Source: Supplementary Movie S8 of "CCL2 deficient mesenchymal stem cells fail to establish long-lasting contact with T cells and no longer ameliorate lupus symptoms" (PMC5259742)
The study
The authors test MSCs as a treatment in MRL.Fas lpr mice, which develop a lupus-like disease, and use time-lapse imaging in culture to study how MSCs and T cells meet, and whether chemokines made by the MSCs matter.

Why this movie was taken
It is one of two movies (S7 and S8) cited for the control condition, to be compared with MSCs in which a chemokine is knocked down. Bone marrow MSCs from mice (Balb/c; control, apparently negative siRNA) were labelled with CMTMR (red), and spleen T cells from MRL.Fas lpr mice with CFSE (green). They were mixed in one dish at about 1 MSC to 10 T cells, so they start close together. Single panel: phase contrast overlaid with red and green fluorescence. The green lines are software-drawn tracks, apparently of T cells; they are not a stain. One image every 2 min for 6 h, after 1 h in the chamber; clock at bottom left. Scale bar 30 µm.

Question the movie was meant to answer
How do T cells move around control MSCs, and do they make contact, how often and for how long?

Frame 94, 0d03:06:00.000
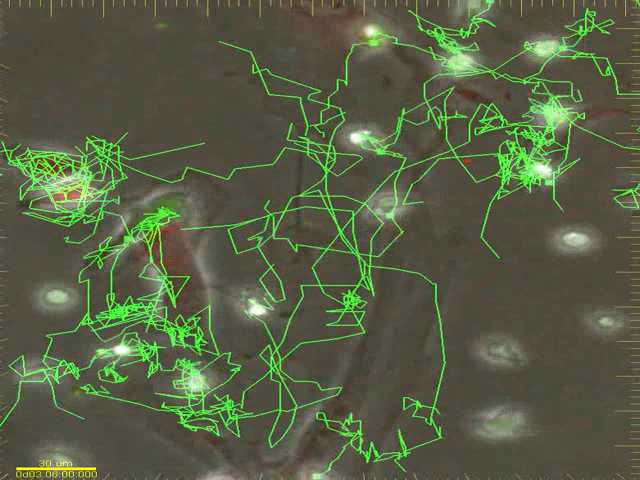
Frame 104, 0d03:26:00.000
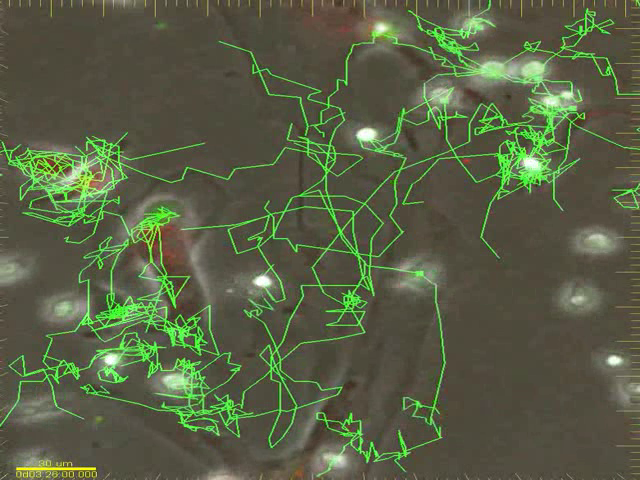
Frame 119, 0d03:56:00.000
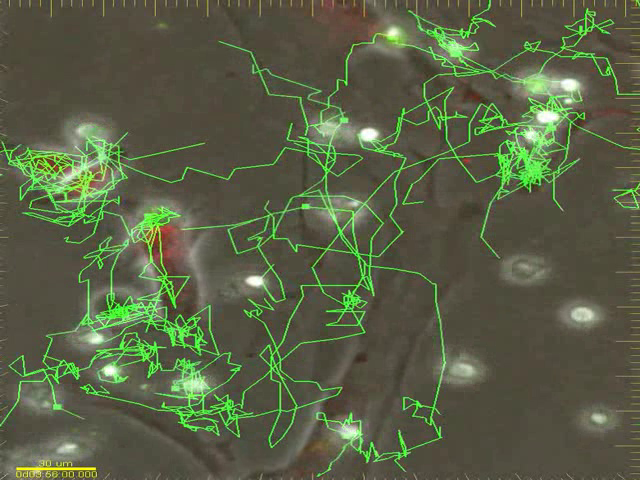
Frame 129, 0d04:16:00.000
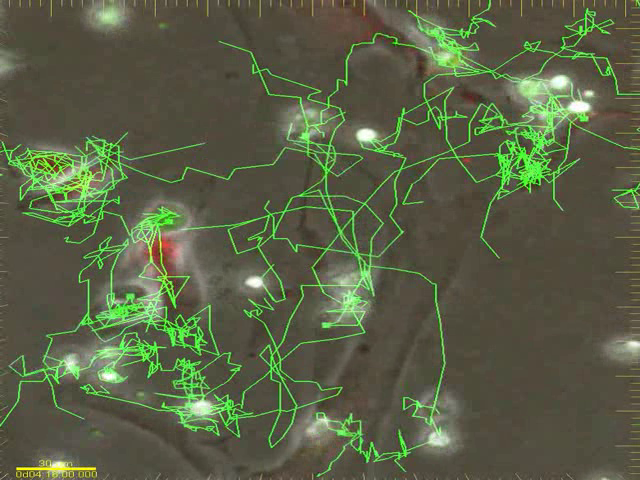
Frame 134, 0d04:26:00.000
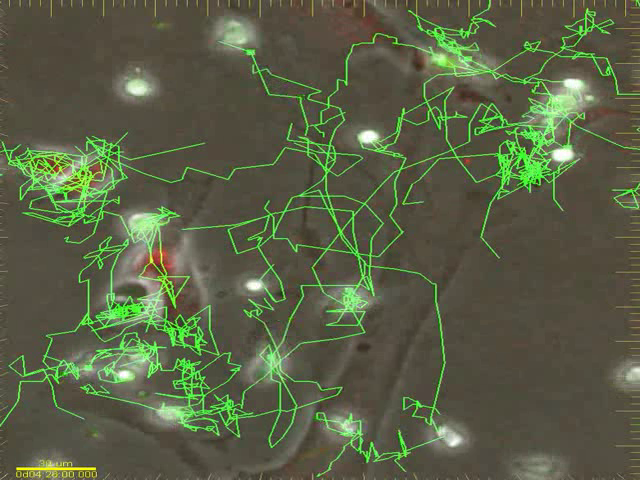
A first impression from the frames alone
A T cell stays about 90 min as a broad, dim, phase-dark patch inside a domed edge, then becomes compact and phase-bright as the MSC withdraws. Seen: after a T cell crosses from the left MSC, CFSE at the spread MSC's upper end is dim, broad and phase-dark. It is enclosed by a curved phase edge that was not there as a dome at 154 min. It keeps this look to about 258 min, then is compact and phase-bright at the same corner while the CMTMR-bright body draws back. Established: lymphocytes that crawl beneath stromal cells turn phase-dark (pseudoemperipolesis). Inference: the MSC lamella may cover or wrap the T cell, so 'contact' becomes near-enclosure with very high local exposure to MSC mediators. The background counts contacts only and does not separate surface from underside engagement. The dome could instead be the T cell's own spread lamella.

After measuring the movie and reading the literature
T cell flattens at stem-cell edge, then rounds
One dye-labelled T cell (one event in one recording) sat flattened and without its usual bright halo at the tip of a stem cell for about 90 minutes and then rounded up within about four minutes; whether the stem cell covered it cannot be told from this movie.

What decides covering, a z-stack with membrane dyes, does not exist here. So the shape change is confirmed for one T cell, and covering by the MSC is neither shown nor excluded.

The first reader saw a T cell become flat at the upper tip of a spread MSC and later round up. A CFSE-labelled T cell does leave the neighbouring MSC at about 162-170 min and settle at the upper corner of the spread MSC. From about 170 to 258 min it is a broad green patch without the bright halo of other T cells. With the software tracks masked, its phase level relative to the local median is negative in 21 of 23 sampled frames, then positive in 9 of 9, jumping to +72 at 262 min. Frame 131 is intermediate, so the change takes 2-4 min. Neighbouring T cells stay bright, which argues against a focus change. No second bright cell is seen approaching, so this is probably one cell, although tracks hide about 30% of the area.

Several measurements speak against the original wording. Against open background the patch is darker in only 2 of 9 frames, so it is grey rather than black. Its green signal does not clearly differ between flat and round. The arch is not a fixed MSC edge: in 12 of 18 frames it lay 0-6 pixels outside the T cell's upper outline, and in the other 6 the measurement did not show this. The patch lies beyond the red MSC body with no clear red over it. A darker object crawls along the same MSC, apparently on open substrate in frames 62-66. It has little CFSE and may not be a T cell.

I favour a T cell spread against the MSC's free tip, its arch being its own margin and halo (about 50%). A draped MSC lamella would move in the same way and is possible (about 30%); two cells (15%) and artefact (5%) remain. The rounding falls within MSC contraction, but one event cannot show cause.

S7 is the same recording. Sampled frames of three other recordings gave no clear case, 0 of 3, a weak negative.

The paper reports contacts of 79-82 min on the MSC surface. Flattening or covering does not appear in the passages, Fig. 6 or supplement legends I examined. The nearest paper, PMC4203966, already counts lymphocytes beneath synovial fibroblasts. What is left as new is the timing of one event.

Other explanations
1. T cell under or wrapped by the MSC lamella (pseudoemperipolesis-like), about 30%. FOR: loss of the bright halo for about 88 min; rims on both sides of the patch at frames 122-130; release in 2-4 min during MSC contraction; T cells are known to flatten beneath endothelium (PMC5810271). AGAINST: no red over the patch, arch follows the T cell, patch at the tip; no z data.
2. Two different cells: the flat one fades and a bright one arrives at frames 131-132, about 15%. FOR: 12 µm displacement; tracks hide key pixels; a little green remains at the old place in 132-133, possibly marker or fill. AGAINST: no incoming bright cell in frames 127-131 and green continuous through 131.
3. Focus or rendering artefact, about 5%. AGAINST: neighbouring T cells stay bright in the same frames and the switch is local.

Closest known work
Nearest: PMC4203966 (opened, passages). T and B cells counted beneath rheumatoid synovial fibroblasts, called pseudoemperipolesis, increased by LPA. Same: lymphocytes with adherent mesenchymal cells. Differs: human synoviocytes, end-point count at 12 h, cells scored as beneath; here position is unproved.
PMC5810271 (opened, passages): T cells beneath endothelium flatten, cover a larger area and move more slowly, seen by interference reflection microscopy. Differs: endothelial monolayer and a method that shows position.
PMC5259742 (source, opened): long MSC-T contacts, said to be on the MSC surface.
PMC3487834 (abstract opening only): CLL cells and CXCL12; a lead, not a test.
What is left as new: only the timing of one flat-to-round change at a contracting MSC. No openly licensed time-lapse of T cells beneath MSCs came up.

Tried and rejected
Using the dome as an MSC marker: rejected, since it follows the T cell's outline in 12 of 18 frames, though this cannot exclude a draped lamella. Using CFSE dimming as a sign of covering: rejected, no clear difference before and after rounding. Counting S7 as a repeat: rejected, same recording. Counting the second dark object as a second covered T cell: rejected, low CFSE and apparently outside the MSC body. Patch areas in a check not used, because tracks hide part of the cell. First script failed on an import. Not run: the same arch measurement on a free T cell as a control, and a systematic count of flat T cells in every frame of the other movies.

